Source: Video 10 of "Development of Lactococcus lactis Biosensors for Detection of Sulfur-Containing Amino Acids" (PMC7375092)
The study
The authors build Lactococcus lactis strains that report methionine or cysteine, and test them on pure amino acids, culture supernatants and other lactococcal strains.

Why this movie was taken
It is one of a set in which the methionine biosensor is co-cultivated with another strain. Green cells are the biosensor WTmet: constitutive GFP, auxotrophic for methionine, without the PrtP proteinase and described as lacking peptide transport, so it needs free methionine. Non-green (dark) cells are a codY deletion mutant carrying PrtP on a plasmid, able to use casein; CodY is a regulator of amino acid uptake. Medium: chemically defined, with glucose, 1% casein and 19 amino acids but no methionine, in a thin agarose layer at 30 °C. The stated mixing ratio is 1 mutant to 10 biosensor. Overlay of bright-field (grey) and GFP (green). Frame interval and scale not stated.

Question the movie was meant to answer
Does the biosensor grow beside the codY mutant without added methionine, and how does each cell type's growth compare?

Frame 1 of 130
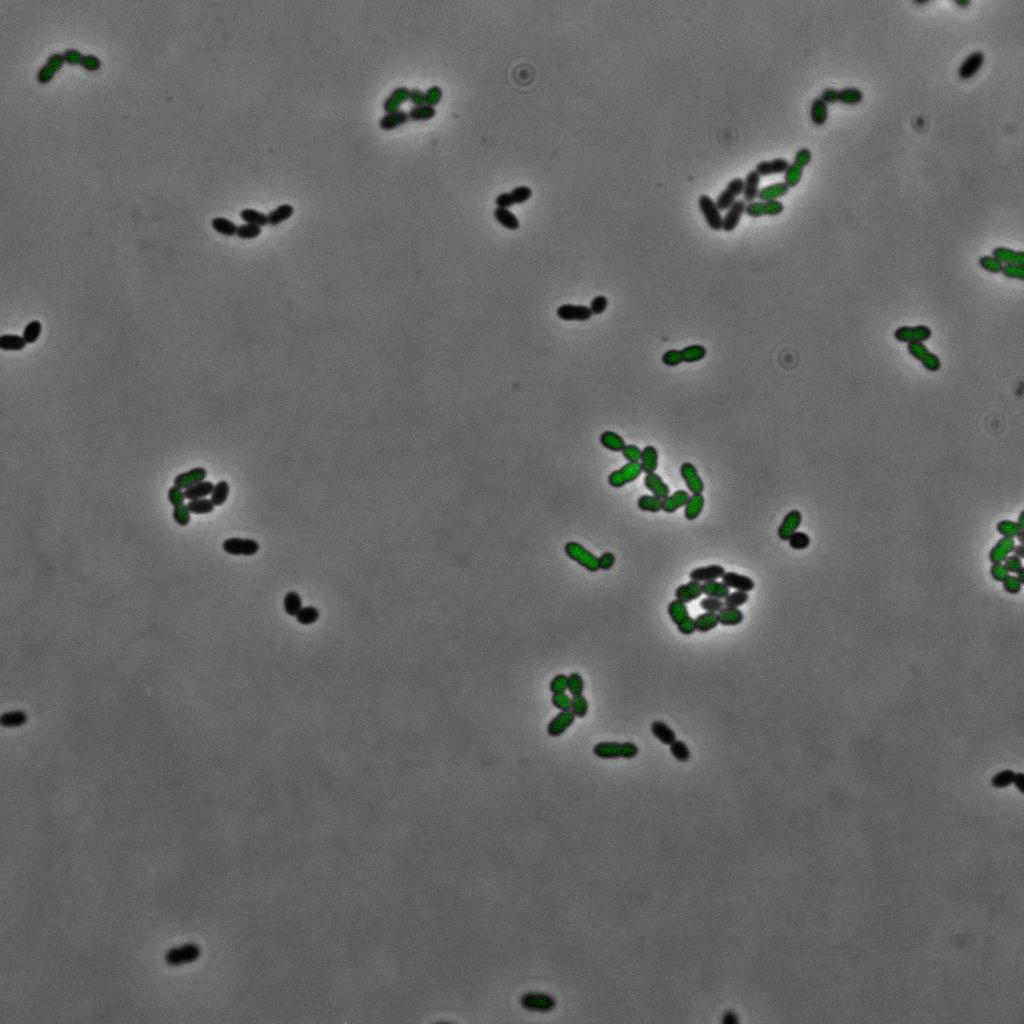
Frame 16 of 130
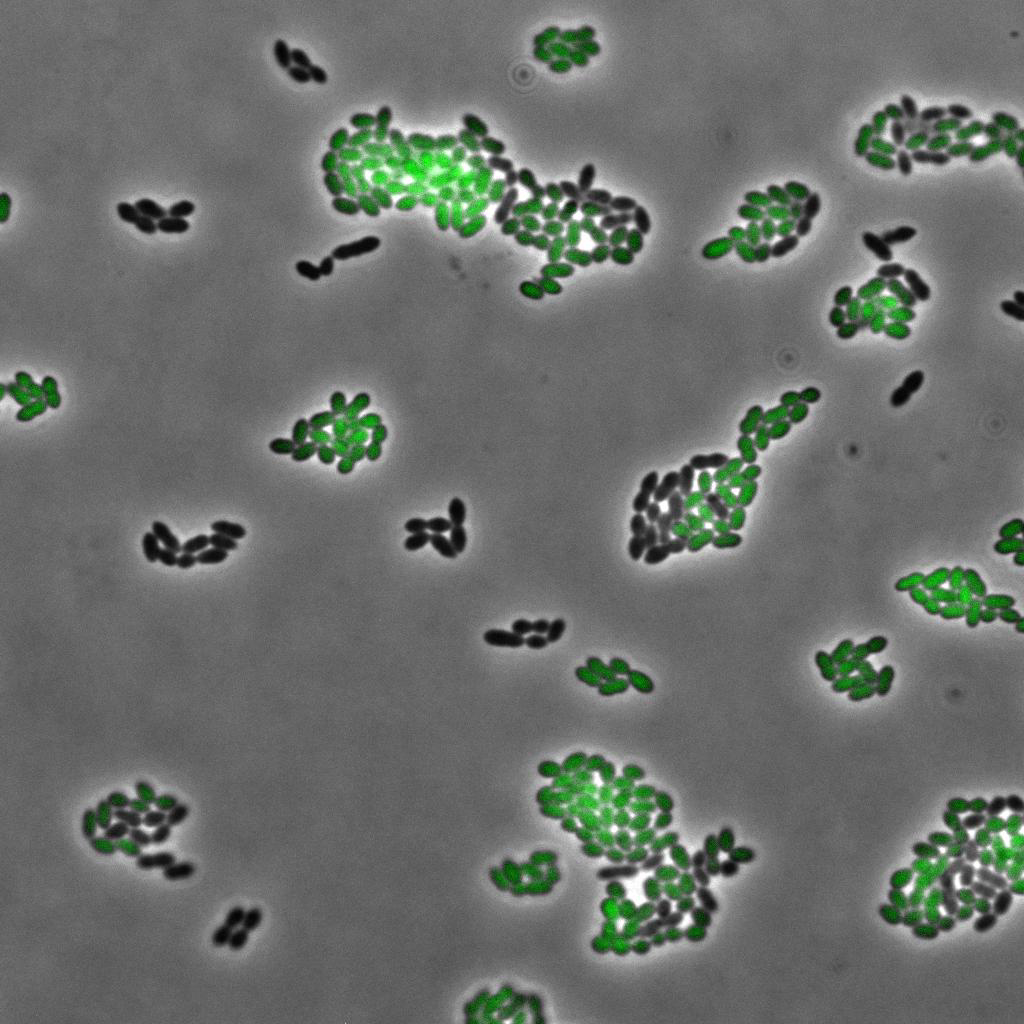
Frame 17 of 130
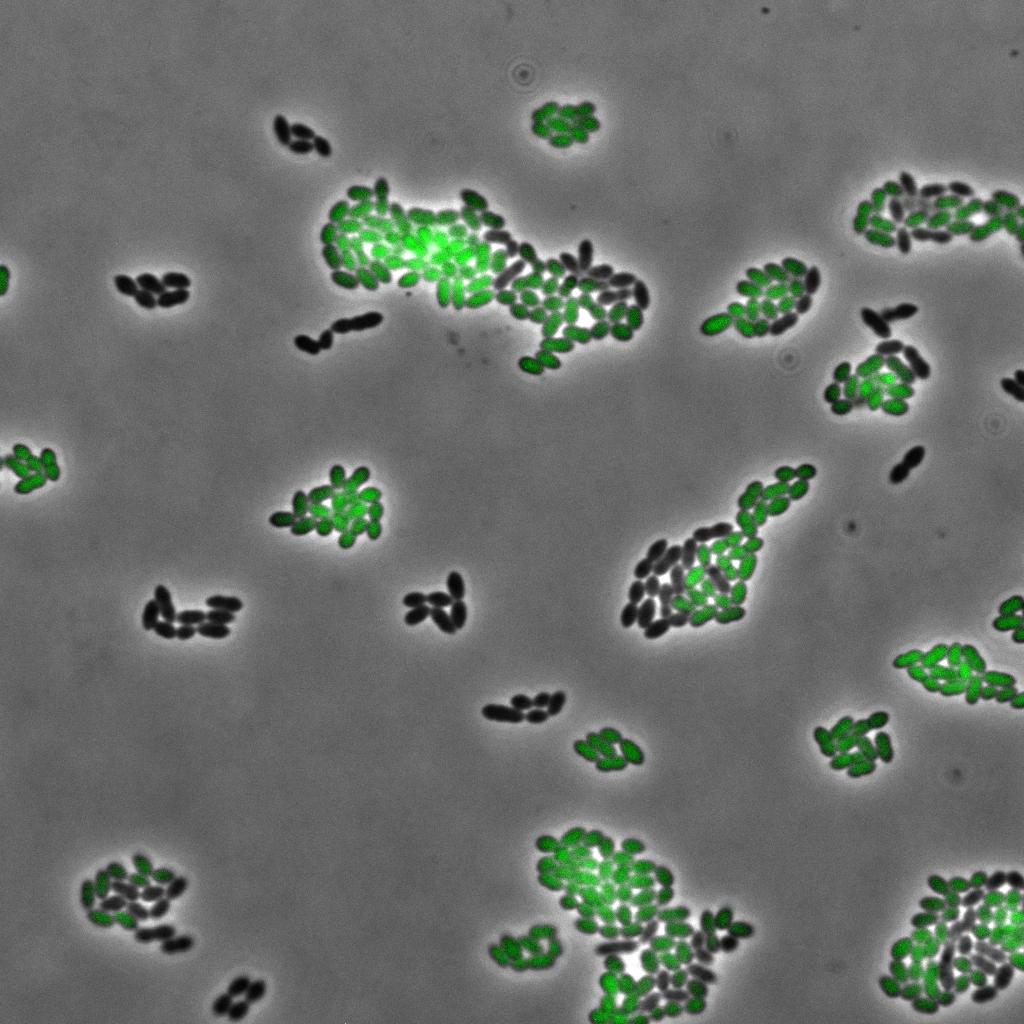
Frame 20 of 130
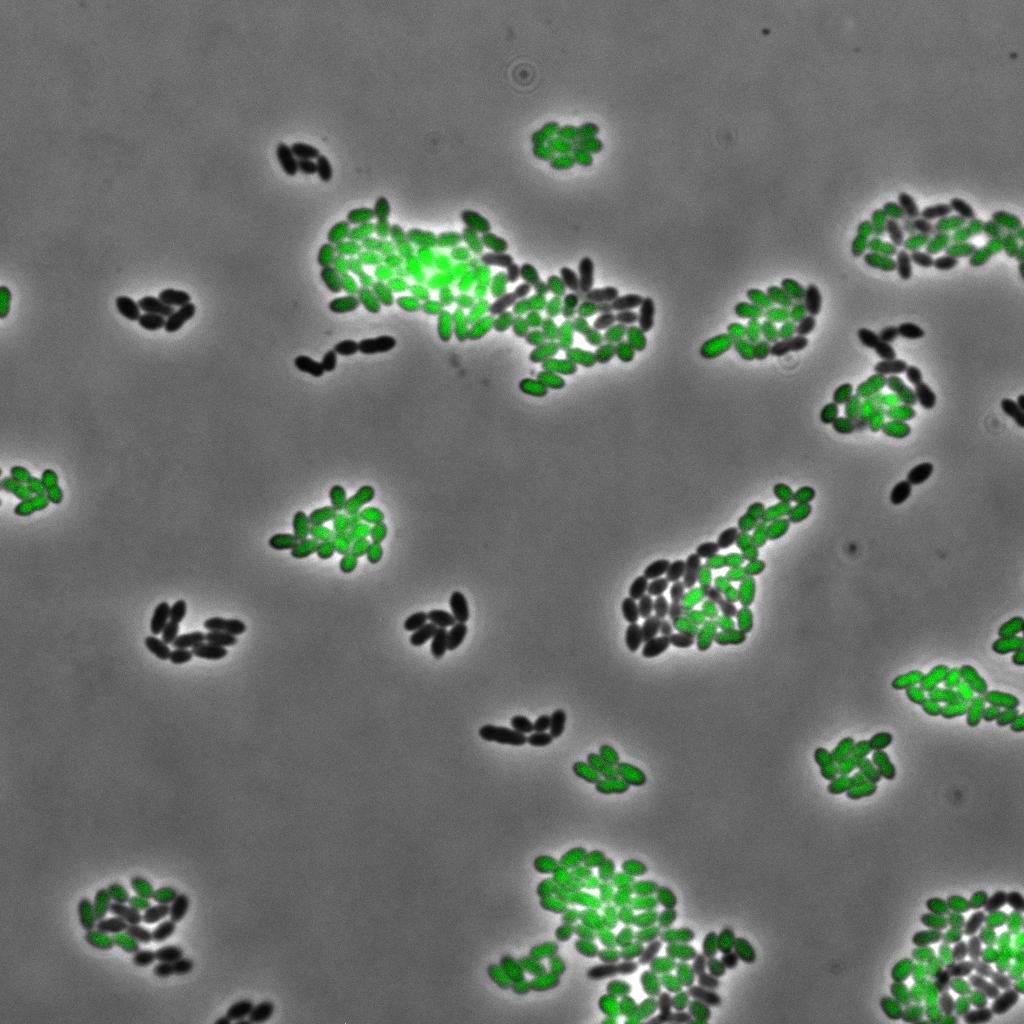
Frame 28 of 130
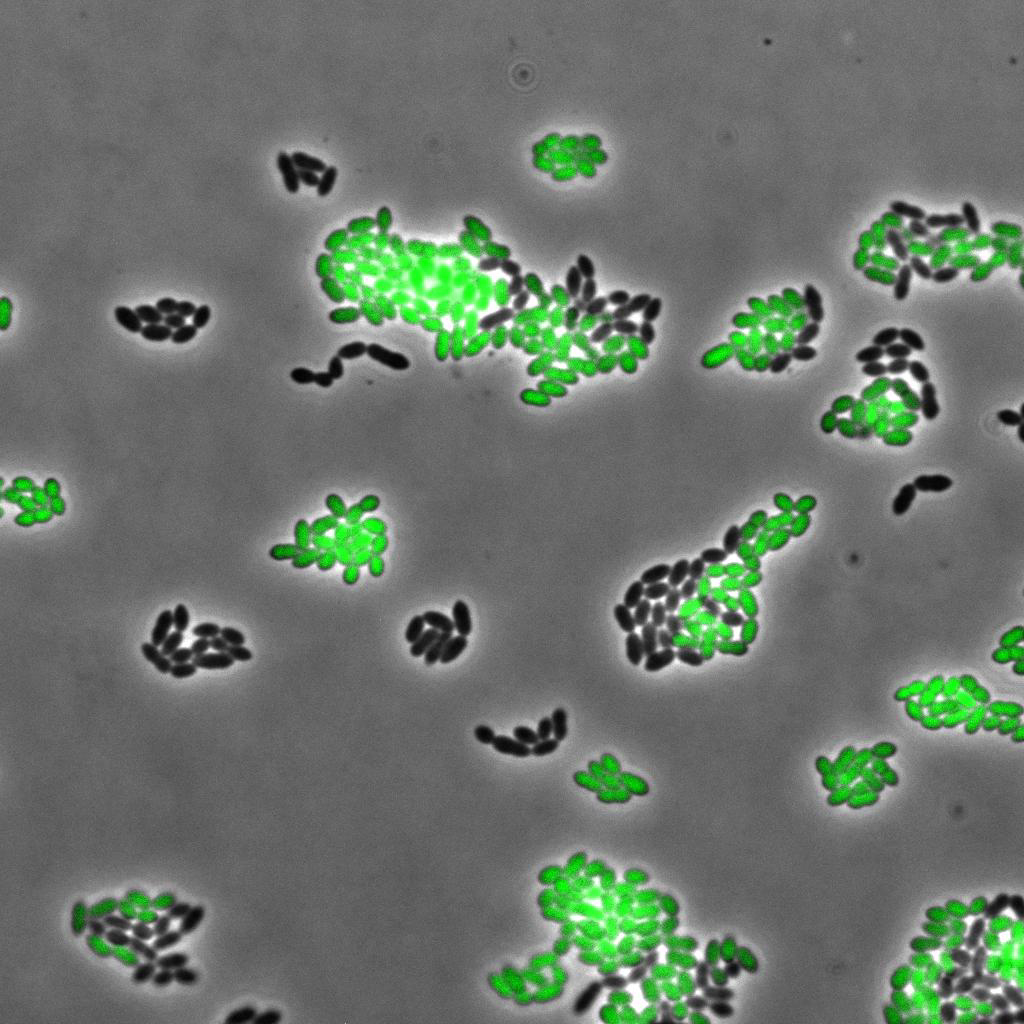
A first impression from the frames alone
The two strains reach a similar total expansion per founder, by different time courses. By eye, an isolated biosensor pair goes from about 2 cells to 7-8, then stops. A mutant group of about 4 reaches roughly 12-13, and a mutant pair reaches about 6-7, with cells about a quarter larger by the end. Both come to roughly 3-4 fold in biomass, although the biosensor takes it early and the mutant spreads it over about 120 frames. If the mutant were feeding freely on 1% casein, it should outgrow a partner living on a fixed small supply. A similar yield leaves open that both strains mostly spent carried-over or free methionine, the mutant more slowly, and that PrtP contributes little here. This weakens the reading that the mutant fed itself while the biosensor starved. Counts are approximate.

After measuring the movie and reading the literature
Mutant gains more area, similar cell numbers
In this one mixed culture the two bacterial strains reach similar cell numbers per starting cell, but the few codY mutant groups that could be followed gained about 1.4 times more area than the biosensor groups, because they kept growing slowly and their cells enlarged after the biosensor had stopped.

The tests that would identify what each strain feeds on (a codY mutant without PrtP, no casein, each strain alone, pre-starved cells) are not in these movies. What follows is one movie and ten isolated groups.

The reader claimed that codY mutant and biosensor reach a similar total expansion per founder by different time courses. The different time courses are real. All 4 biosensor groups grow fast, slow abruptly at frames 16-20 and then stay flat. All 6 mutant groups continue after frame 20, adding 1.7-2.9 fold against 1.04-1.12, with a rate that decays to nearly nothing by frame 110.

The equal expansion is half right. Cell numbers, counted by eye, overlap: about 3-5 fold against 2.7-4 fold. Area does not: 4.4-5.2 in 4 of 4 mutant groups against 3.1-3.3 in 3 of 3 biosensor groups. With so few groups p is 0.057. The order holds at three thresholds; by convex hull from frame 1 one biosensor group, with a faulty first mask, overlaps. Part of the excess is cell enlargement, about 17-32% in three groups.

The best reading is an early shared methionine supply, then slow mutant-only growth, probably on casein. Slowing in the same window (5 of 6 mutant groups) fits a common limit; the tail fits a source closed to the biosensor. Neither source is shown, and the smooth deceleration and similar cell numbers leave the reader's carry-over explanation open. It is weakened, not excluded, by the biosensor barely growing in Movies 9 and 5.

The reader's other doubt stands. Wild type with the same plasmid doubles every 10.5 frames and reaches 4.1 fold by frame 24 in a drift-corrected window, still expanding, whereas the codY groups take most of the movie to reach 4.4-5.2. PrtP seems to support little growth of this mutant here. A slow partner leaving methionine unconsumed could add to the secretion that the authors infer, but their supernatant values, positive for codY and undetected for wild type, favour some secretion.

The paper shows only endpoints. Its "7 h" codY panel resembles a late frame, and the wild-type panel frame 25-28 of Movie 9, so their ages may differ; the interval of Movie 10 is unprinted, and Movie 7 shows ten minutes.

Use of free amino acids first and casein peptides second is already described for lactococci (PMC7058034). What remains is a small quantitative example of a known pattern.

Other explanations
1. Both strains spend only carried-over or free methionine, the mutant more slowly (reader; about 25%). For: modest yields, similar cell numbers, shared slowing, late mutant plateau. Against: area folds differ (4 of 4 v 3 of 3 groups), and the biosensor barely grows in Movies 9 and 5 (green pixels about 1.5x and 1.4x, some of it brightening). That does not exclude it: those inocula may have been starved longer, or the fast dark strain may have taken the pool.

2. The mutant feeds on casein throughout and leaks methionine that feeds the biosensor (paper; about 15%). For: codY supernatant has 0.004 mM by HPLC and 0.008 mM by biosensor; WT none detected. Against: the biosensor stops while the mutant still grows, so leakage would have to stop or be retaken.

3. The late mutant rise is swelling only (about 5%). For: area per cell rises 17-32% in three groups. Against: counts also rise, e.g. M4 about 7 to 11, M5 5 to 8, M6 2 to 5 after frame 20.

4. A limit other than methionine, such as acid, focus or light, or segmentation bias (about 5%). Biosensor area is flat for about 100 frames, against drifting segmentation; packing in B4 and B6 centres can hide some biosensor area. Acid and light are untested.

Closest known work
Nearest opened: PMC7058034 (Nat Commun 2020, passages read). It states that in mixed dairy cultures lactococci first compete for free amino acids, methionine included, then for peptides released from casein, and that codY deletion raises the low-affinity methionine transporter BcaP. Same: the sequential-use logic and the codY-methionine link. Differs: no PrtP+ codY co-culture, no fold per founder. Left as new: only the time courses and folds for ten groups in one movie.

PMC7375092 (source, opened): same movie, endpoints and supernatant methionine only.

PMC7117943 (AEM 2020, passages read): peptide uptake systems are strongly raised in a codY deletion strain, which would predict good growth on casein. Differs: peptidase mutant in glycine medium.

PMC2827410: search hit only, not opened.

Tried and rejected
- First windows clipped three mutant groups at the end; enlarged.
- The GFP mask missed dim B6 cells in frame 1, giving a false area fold of 4.35 and a hull fold of 5.67; area remeasured unmasked as 3.06, hull not remeasured.
- B4 is cut by the field edge at first; its fold from first frame (13.7) was discarded.
- Movie 9: whole-field 6.6x is inflated by drift; the drift-corrected window gives 4.07x at frame 24 and 3.97x at frame 28, where colonies lighten and the darkness threshold begins to fail. Founders there were not tracked.
- Movie 11: dark area goes 46k, 36k, 47k px (frames 5, 20, 40) with drift, and green area grows partly by brightening, so only the direction is used.
- Movie 7: green pixels rise from 5.9k to 42k with brightening, but the darkness-based biosensor area does not rise (5.0k to 3.4k), so its expansion rests on the images; dark area 1.4x.
- Literature searches found no founder-level data for codY PrtP+; open papers only.

